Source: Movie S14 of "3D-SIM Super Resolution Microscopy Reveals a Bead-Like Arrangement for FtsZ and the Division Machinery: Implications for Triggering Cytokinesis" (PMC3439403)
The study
The authors use 3D structured illumination and deconvolved wide-field fluorescence microscopy to look at how the cytoskeletal protein FtsZ and other division proteins are arranged at the division site in rod-shaped Bacillus subtilis and spherical Staphylococcus aureus.

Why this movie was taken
It follows another division protein, PBP2, an essential enzyme that catalyses the final stages of peptidoglycan synthesis during formation of the division septum. Live S. aureus cells (strain SA136, grown in L-broth at 37°C) express GFP fused to the N-terminus of PBP2 from a xylose-inducible promoter. Green is GFP-PBP2; no membrane or other marker is mentioned. Single panel with several PBP2 rings, which can lie in different orientations because the cells are spherical. Conventional wide-field time-lapse, deconvolved, taken on the OMX Blaze system; one image every 10 s. The caption says 1 min; the printed clock runs from 0 to 50 s (6 frames). Scale bar 0.5 µm.

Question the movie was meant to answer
How is GFP-PBP2 fluorescence distributed within the rings, and does that distribution change or stay the same over about a minute?

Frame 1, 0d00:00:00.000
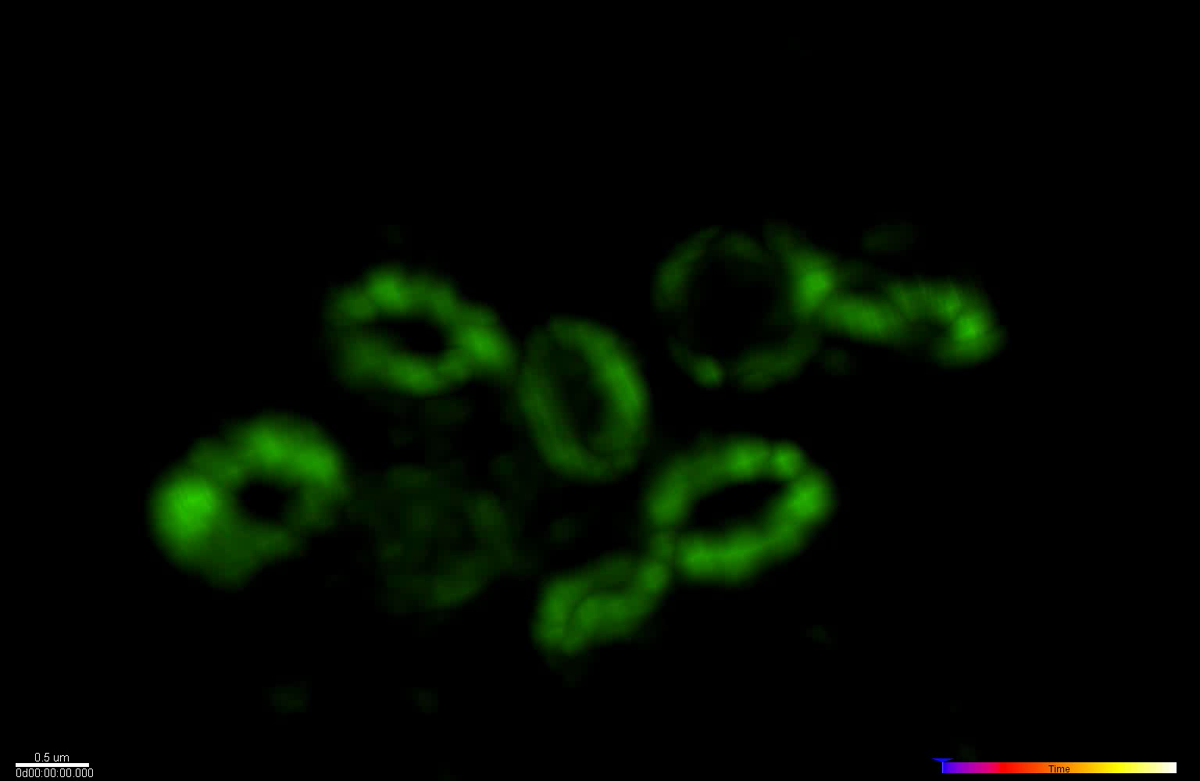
In these dividing *S. aureus* cells, PBP2 is gathered at the septum, where each coccus builds the cross-wall that will split it in two. FtsZ polymers under the membrane mark the division plane and recruit the synthesis machinery. PBP2, anchored in the membrane with its catalytic domains outside, polymerises lipid II into glycan strands and crosslinks their peptides, so the wall grows inward as a closing annulus. Other work shows that PBP2 localisation depends on FtsZ and on substrate, so its pattern could report the FtsZ scaffold, sites of active synthesis, or both.

GFP-PBP2 already forms closed or nearly closed rings in several cells, about 1 µm across and seen at different tilts because division planes vary between cocci. The enzyme is unevenly distributed: the most open ring has dense arcs separated by weak gaps, and another carries bead-like foci. The middle tilted ring lacks beads but is one-sided, denser along the flank facing the most open ring. Tilt and deconvolution could exaggerate some of this unevenness. One ring has a thick band around a small opening, probably a more advanced septum. One cell shows only faint, diffuse signal, perhaps lacking a ring or lying out of focus.

Septum synthesis takes roughly a quarter of a cell cycle of about an hour in other work [PMC4557339], so changes over 50 s should mainly reflect PBP2 rearranging within rings rather than constriction.

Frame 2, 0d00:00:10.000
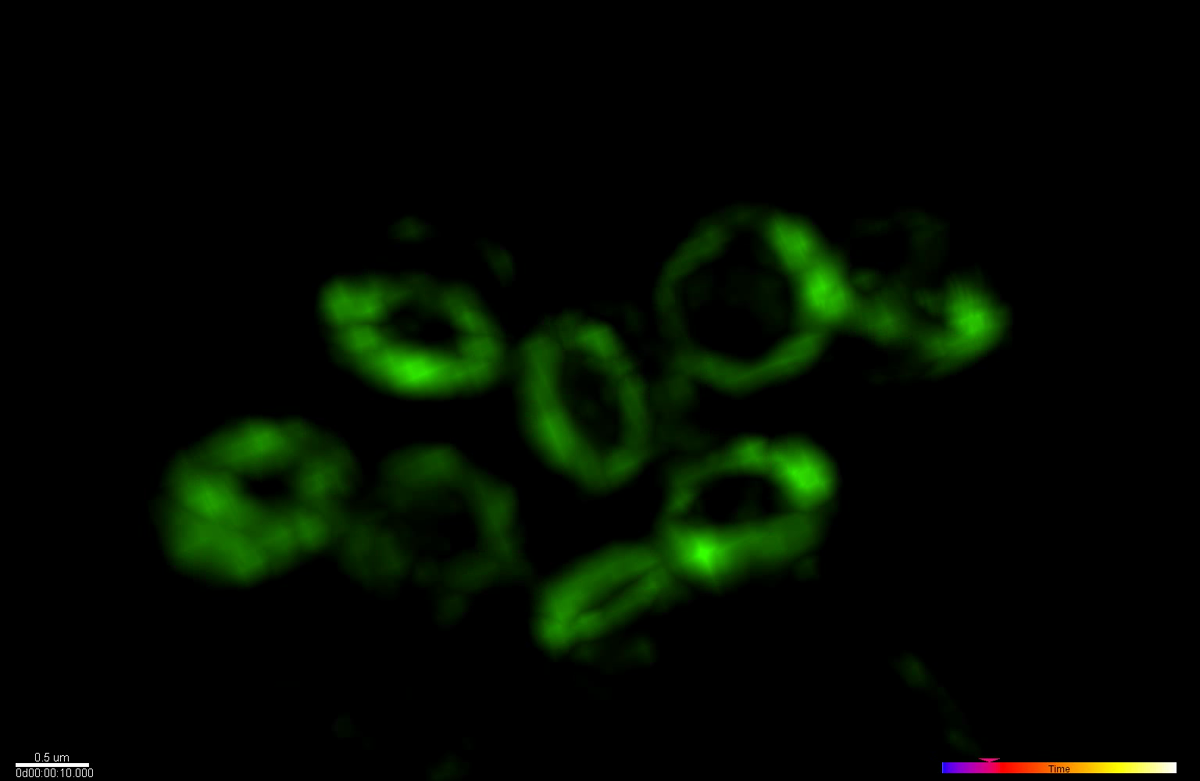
PBP2 is redistributing around the septal rings within 10 s, while the rings keep roughly the same diameters and positions. In the ring above the thick septum, enrichment shifts from the top toward the opposite arc, and in the middle tilted ring it switches from the flank facing the most open ring to the flank facing away. The beaded ring now has two strong patches on opposing sides, and the most open ring has filled several weak gaps. The thick septum instead loses its dominant patch and becomes more even, with no clear narrowing of its opening.

Because neighbouring rings change differently, uniform bleaching cannot explain this, though focus and tilt may contribute, since a small focal shift could favour one flank of a tilted ring. The flank-to-flank switch spans about 1 µm in 10 s; the septal synthases FtsW and PBP1 move only about 15–16 nm/s [PMC10994846], so if PBP2 is comparable, a patch walking with synthesis is too slow. New enzyme synthesis is also too slow. PBP2 molecules are probably diffusing in the membrane and being captured or released at septal sites, perhaps as FtsZ polymers or substrate supply shift.

The faint cell now shows a weak, incomplete ring, so it probably had PBP2 at its division site, poorly resolved earlier.

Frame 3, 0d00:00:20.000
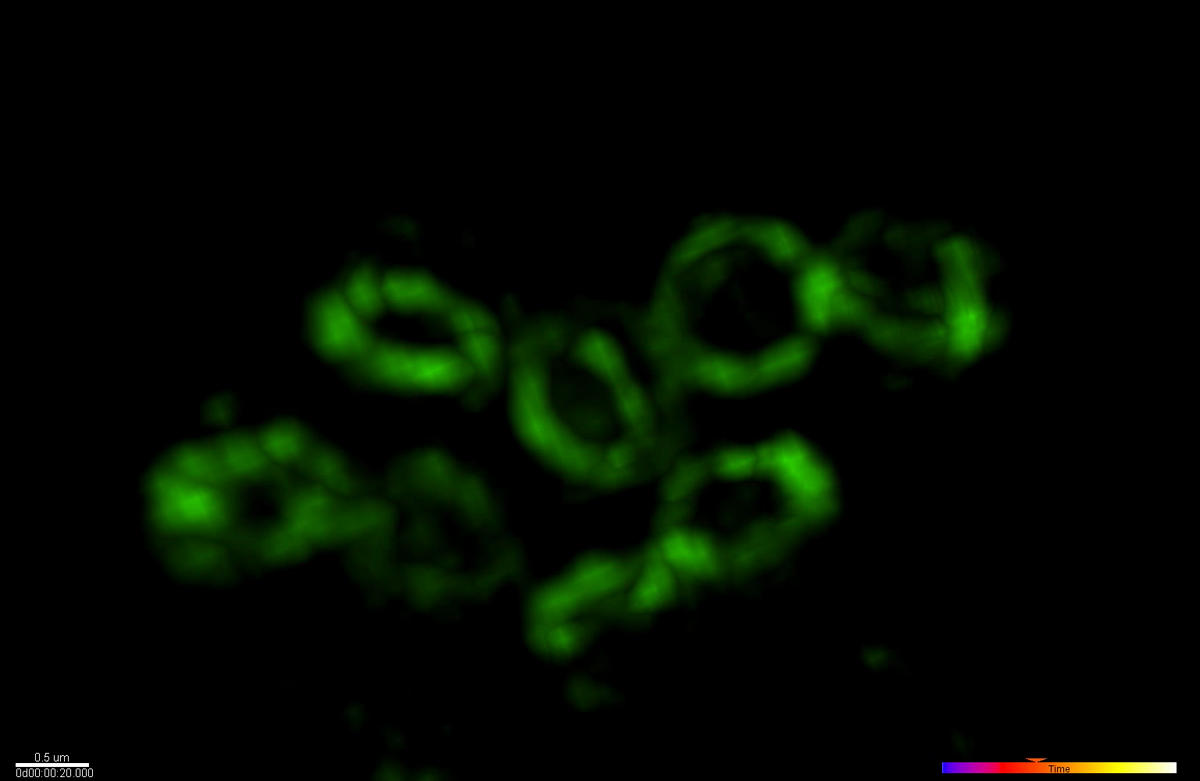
PBP2 keeps rearranging within the septal rings, and their little-changed diameters again argue against constriction as the cause. In the thick septum, the broad band has resolved into several foci, with one strong patch on the side away from the faint cell and a weaker lower arc, so its earlier evening out was temporary. The ring above it has lost the dominance of its lower arc and is now divided into segments separated by narrow gaps, with its upper arc refilled.

Not every enrichment moves: the beaded ring keeps its two opposing patches, although one has weakened, and the middle tilted ring stays enriched on the flank facing away from the most open ring. This mixture of persistent and changing patches does not fit a whole ring rotating rigidly. It fits better with local capture and release of diffusing PBP2, probably at changing FtsZ or substrate-rich sites, although deconvolution may sharpen the gaps.

The most open ring becomes more continuous as its weaker arcs fill, but its strongest signal still lies where it meets its neighbour, so either cell could contribute. The faint cell's weak ring persists, supporting real septal PBP2 there.

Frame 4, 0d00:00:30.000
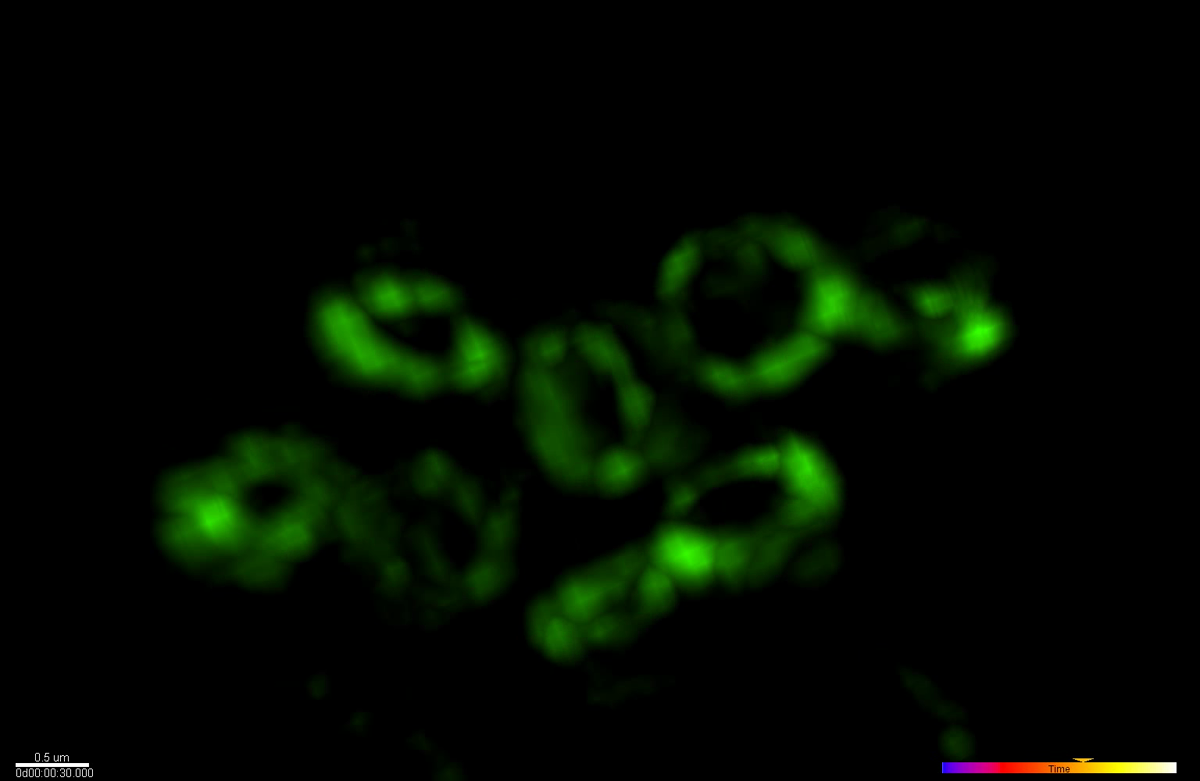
PBP2 continues to shift between arcs of the septal rings, but some dense sites now last for more than one interval. The thick septum keeps its strong patch on the side away from the faint cell, now closer to the opening, while its upper foci blur into a weaker band. In the ring above, the separate side and lower patches give way to one long arc, and a weak gap appears beside the strengthened arc opposite. The middle tilted ring loses signal from its enriched flank and gains a focus at its lower end, so that flank's dominance lasts no longer than about 20 s.

The beaded ring retains both opposing patches, and the one beside the neighbouring edge-on septum has brightened. Local gain without ring narrowing fits PBP2 exchanging between longer-lived capture sites, perhaps FtsZ-rich or substrate-rich, though overlap with that neighbour could add signal.

In the cell beside the most open ring, an elongated band has shrunk to a compact focus and the rest has faded. Tilt or focal drift could explain this, so it is not evidence of septum closure.

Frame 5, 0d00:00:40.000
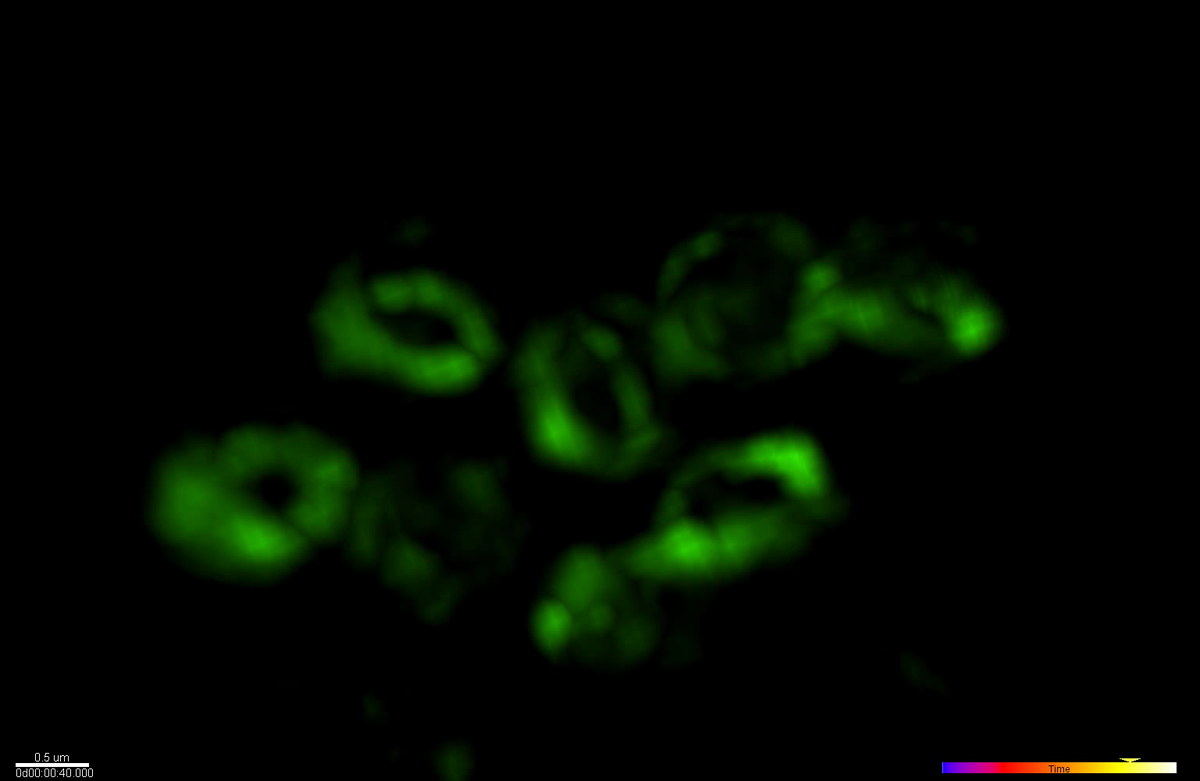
PBP2 keeps exchanging around septa that are not visibly narrowing, and some sites that looked stable at 30 s lose their signal. In the thick septum, the strong patch beside the opening disperses and enrichment now lies along the lower arc. In the ring above it, the side arc weakens as the lower arc next to it strengthens. The middle tilted ring loses its new lower focus and becomes dense again on its flank facing away from the most open ring, the flank enriched at 10–20 s, so PBP2 has returned to a site it had left. Such shifts could be lateral movement or local release and capture; 10 s sampling cannot tell them apart.

The beaded ring is again the exception, retaining both opposing patches, though the one near the neighbouring septum is weaker and spreads along its arc. These may be longer-lived binding sites, but the movie does not follow individual PBP2 molecules.

The most open ring dims broadly and its lower arc nearly vanishes, while the adjacent cell loses the vertical form its band had at 20 s and again shows a band running toward the most open ring, as at 0 s. The edge-on septum also changes shape, so tilt or focal drift is likelier here than ring disassembly.

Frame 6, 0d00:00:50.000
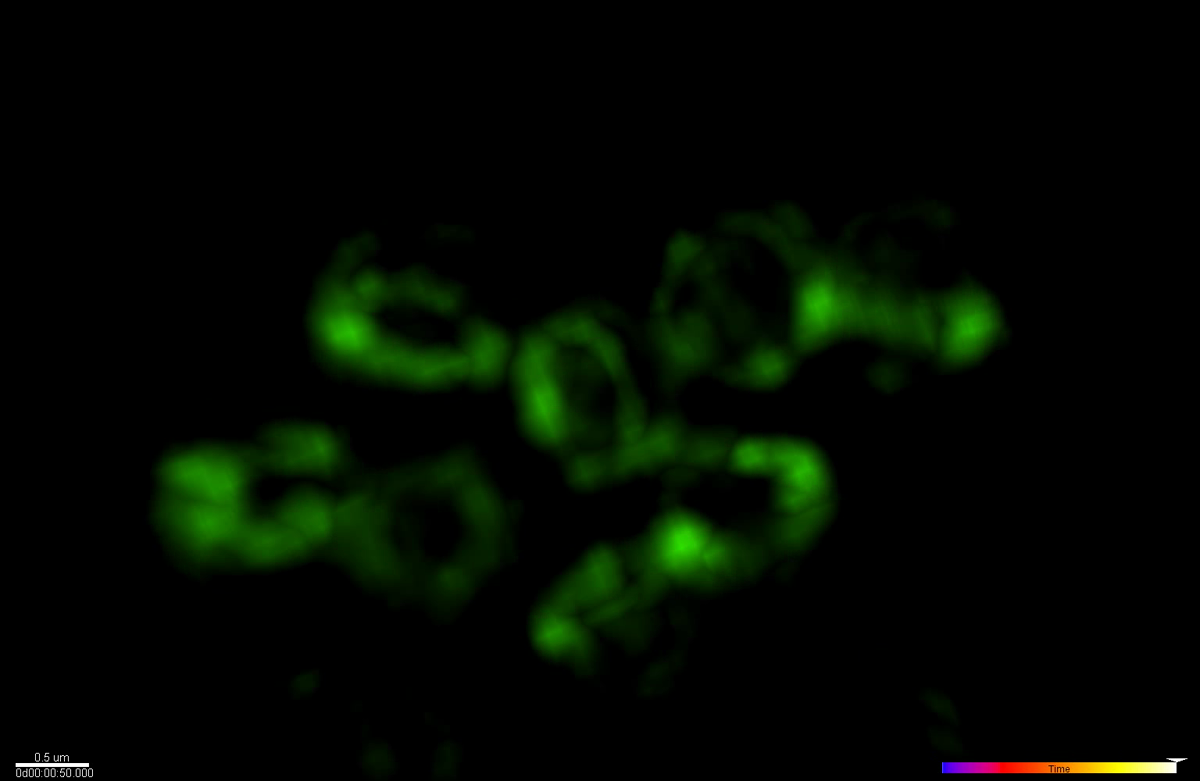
PBP2 ends the 50 s still unevenly spread and still rearranging within septa that show no consistent narrowing. In the thick septum, PBP2 leaves the lower arc and gathers again on the side away from the faint cell, while a gap opens on the opposite side. A growing cross-wall would not reopen, so this gap probably reflects PBP2 loss or tilt. The return to a side that was dense at 20–30 s suggests a site that empties and refills. The ring above gains a dense side patch as its upper arc thins.

The middle tilted ring keeps its flank patch, shifted along the flank, and the beaded ring keeps both opposing patches although the arcs between them fade. Exchange at sites of differing lifetime still fits best.

The faint cell now shows a nearly complete ring, further support for septal PBP2, though its signal had dipped at 40 s and better focus may have revealed it. The band beside the most open ring is densest at its two ends, as expected for a ring seen nearly edge-on. Its far end dims slightly while the end at the most open ring regains signal, where the two cells overlap.

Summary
Dividing *S. aureus* cocci concentrate PBP2 at the septum, where it polymerises and crosslinks peptidoglycan as the cross-wall grows inward. Other work ties its localisation to FtsZ and to substrate. GFP-PBP2 already formed uneven septal rings at 0 s, including one thick annulus around a small opening, probably a more advanced septum. By 10 s enrichment had shifted within several rings, most plainly from one flank of the middle tilted ring to the other and from the top to the lower arc of the ring above the thick septum. At 20–30 s the thick septum's band split into foci and the ring above it gained a long dense arc. At 40 s enrichment in the thick septum lay along its lower arc, and by 50 s it had returned to the side away from the faint cell, leaving a gap opposite. The beaded ring kept two opposing patches from 10 to 50 s. Septa showed no consistent narrowing, as expected for closure that takes many minutes. Diffusing PBP2 probably exchanges among capture sites of different lifetimes, although focal drift and tilt contribute, especially in the most open ring and its edge-on neighbour.

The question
GFP-PBP2 is unevenly distributed around the septal rings, in dense arcs, foci and weak gaps, and this pattern changes between frames 10 s apart while the rings themselves largely persist. The movie answers this clearly for the overall pattern. The thick septum and the ring above it show the change best at 0, 10, 30, 40 and 50 s; the middle ring is denser on one flank at 0 s, on the other at 10–20 s, less so at 30 s, and on that second flank again at 40–50 s. The beaded ring shows that some enrichment lasts. The movie answers only partly how much change is molecular, because focus, tilt and deconvolution alter intensity. The middle ring's first switch is faster than movement at the 15–16 nm/s of the septal synthases FtsW and PBP1 [PMC10994846], if PBP2 is comparable, but smaller shifts could be directed movement or exchange. PBP2 alone is labelled, so the movie cannot show whether FtsZ changes with it; companion movies show uneven, changing FtsZ and EzrA rings on a similar timescale.

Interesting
First, the beaded ring keeps opposing patches from 10 to 50 s while nearby rings change more. These could be stable FtsZ- or substrate-rich sites, but they lie near the ends of a tilted ring, where projection concentrates signal. Confidence is low to moderate. Imaging rings face-on in vertically trapped cells with labelled FtsZ, plus FRAP of the patches, would test this.

Second, PBP2 covers a broad annulus in the thick septum, suggesting that it works, or is retained, behind the leading edge. The broad band is clear, but activity there is a guess, since tilt and blur widen it. Short fluorescent D-amino acid pulses with super-resolution imaging would map synthesis.

Third, the faint cell's ring is weak and incomplete at 10 s, fades at 40 s and looks nearly complete at 50 s. This could be a young septum, since other work finds cells with EzrA at the division site before PBP2 arrives [PMC3215724], but the signal fluctuates rather than rising steadily, so low expression or changing focus is at least as likely. Confidence is low. Longer three-dimensional imaging with FtsZ and membrane markers would decide.

